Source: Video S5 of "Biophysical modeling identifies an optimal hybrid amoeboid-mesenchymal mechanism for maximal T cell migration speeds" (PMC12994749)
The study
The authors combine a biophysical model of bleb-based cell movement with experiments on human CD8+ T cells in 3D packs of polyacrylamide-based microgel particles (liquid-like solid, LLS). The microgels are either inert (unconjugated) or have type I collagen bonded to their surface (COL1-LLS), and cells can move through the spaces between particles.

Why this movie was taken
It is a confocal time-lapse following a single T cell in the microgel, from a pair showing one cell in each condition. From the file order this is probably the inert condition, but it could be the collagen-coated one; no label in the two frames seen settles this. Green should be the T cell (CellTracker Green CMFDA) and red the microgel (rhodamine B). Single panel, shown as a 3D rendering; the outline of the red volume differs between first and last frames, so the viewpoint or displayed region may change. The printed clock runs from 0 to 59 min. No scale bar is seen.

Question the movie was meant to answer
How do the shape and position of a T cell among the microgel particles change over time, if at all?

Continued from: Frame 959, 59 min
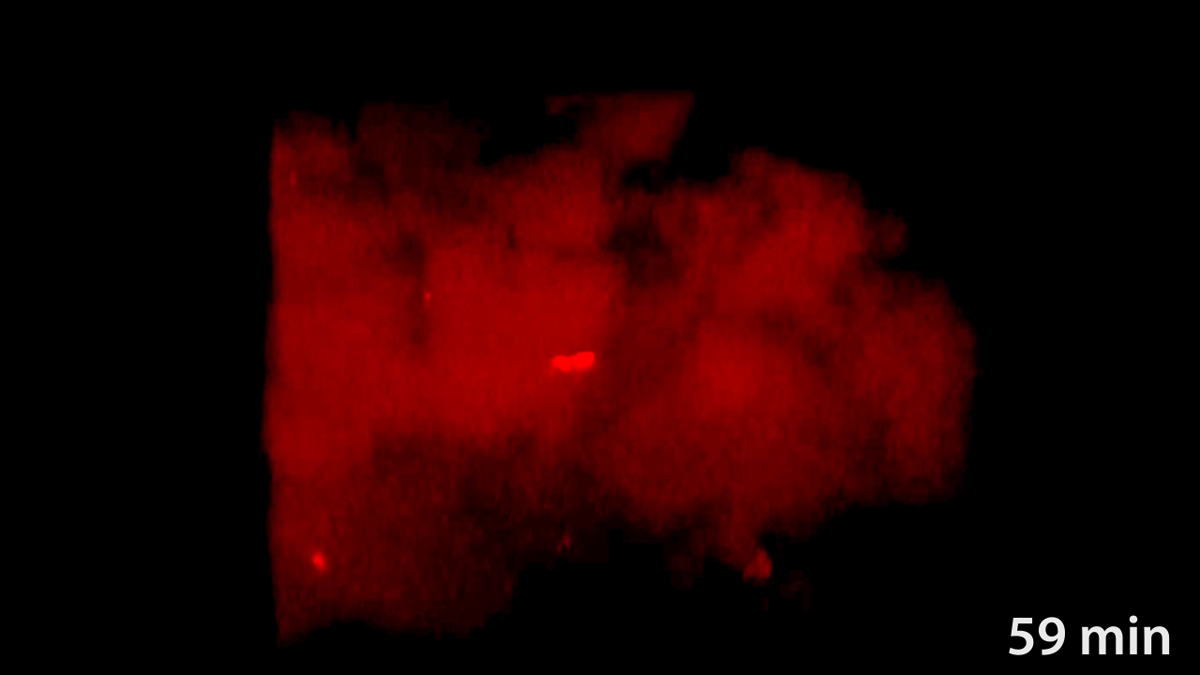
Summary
The T cell lives in a pack of microgel particles and moves by moulding its soft body through the gaps between them. Cortical actomyosin contraction probably squeezes cytoplasm forward, though only cytoplasmic dye is seen. The cell travels about one and a half body lengths by 7 min and reaches the lower limit of the imaged pack, so its bent and compact forms at 8-12 min may be only part of it. It moves on, and its signal is lost around 20-21 min and returns by 23 min, probably after a dip below the imaged pack. It then climbs, alternating between probing and advancing: it forks at 31 min, commits to one arm by 34 min, drops side lobes at 38-40 min, passes the bright gel speck and forks again by 42 min. After a compact, stalled phase (43-46 min), it stretches into a rod along a cleft (50-53 min), climbs more than a cell length by 55 min, forks once more to turn over a gel block, and disappears from view by 59 min. Fronts usually extend first and rears follow.

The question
The movie answers the question for this cell. Shape change is clear: the cell is lobed at 0 min, a forked club at 31 min, a body with a pointed tip and side lobe at 42 min, and a straight rod at 52-53 min. Position change is also clear: when the turning view is worked out from the gel specks, the specks hold still while the cell's visible centre ends about four cell lengths from its start, along a winding path of roughly ten. The climb at 50-55 min runs at about a quarter of a cell length per minute. These figures are least certain at 7-23 min, when the cell is cut off or lost, and lack a scale bar. The companion movie, in a fixed view, shows a cell that also reshapes strongly but ends within about one cell length of its start after almost two hours. No label says which gel is which; the paper's labelled comparison puts collagen first, so this cell is perhaps the collagen one, but that is a guess and one cell each proves no difference. The movie cannot show whether blebs or adhesion drive the movement.

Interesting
1. The cell often extends two arms, then one shrinks as the other fills (31-34, 39-40 and 54-55 min). The arms may compete for cytoplasm or cortical contractility, with pore resistance choosing the winner; other leukocytes use the nucleus to pick the path of least resistance [PMC12307229]. I am fairly sure of the pattern, unsure of the cause. Test: forked channels of set widths, with myosin II inhibition and a nuclear dye.

2. Rounded knobs and lobes vanish within about a minute (27-28, 38-39, 45-46 min). They could be blebs, failed actin-rich probes or a caught uropod. I am moderately sure they are real, but a new image volume appears only about every 25 s, so some are caught once, and view rotation may expose or hide others. Test: faster imaging with membrane and F-actin reporters, looking for membrane that bulges before actin arrives, with Arp2/3 inhibition.

3. The cell advances in bursts separated by compact pauses, clearest at 43-46 min; the quiet spell at 8-12 min is less sure because part of the cell is cut off. The pauses may be a search at junctions, or the nucleus may be stuck at a narrow pore; similar collagen-bonded packs were made with gaps of about 7-10 µm [PMC10008099]. The causes are guesses. Test: a nuclear dye with pore mapping in a fixed view.

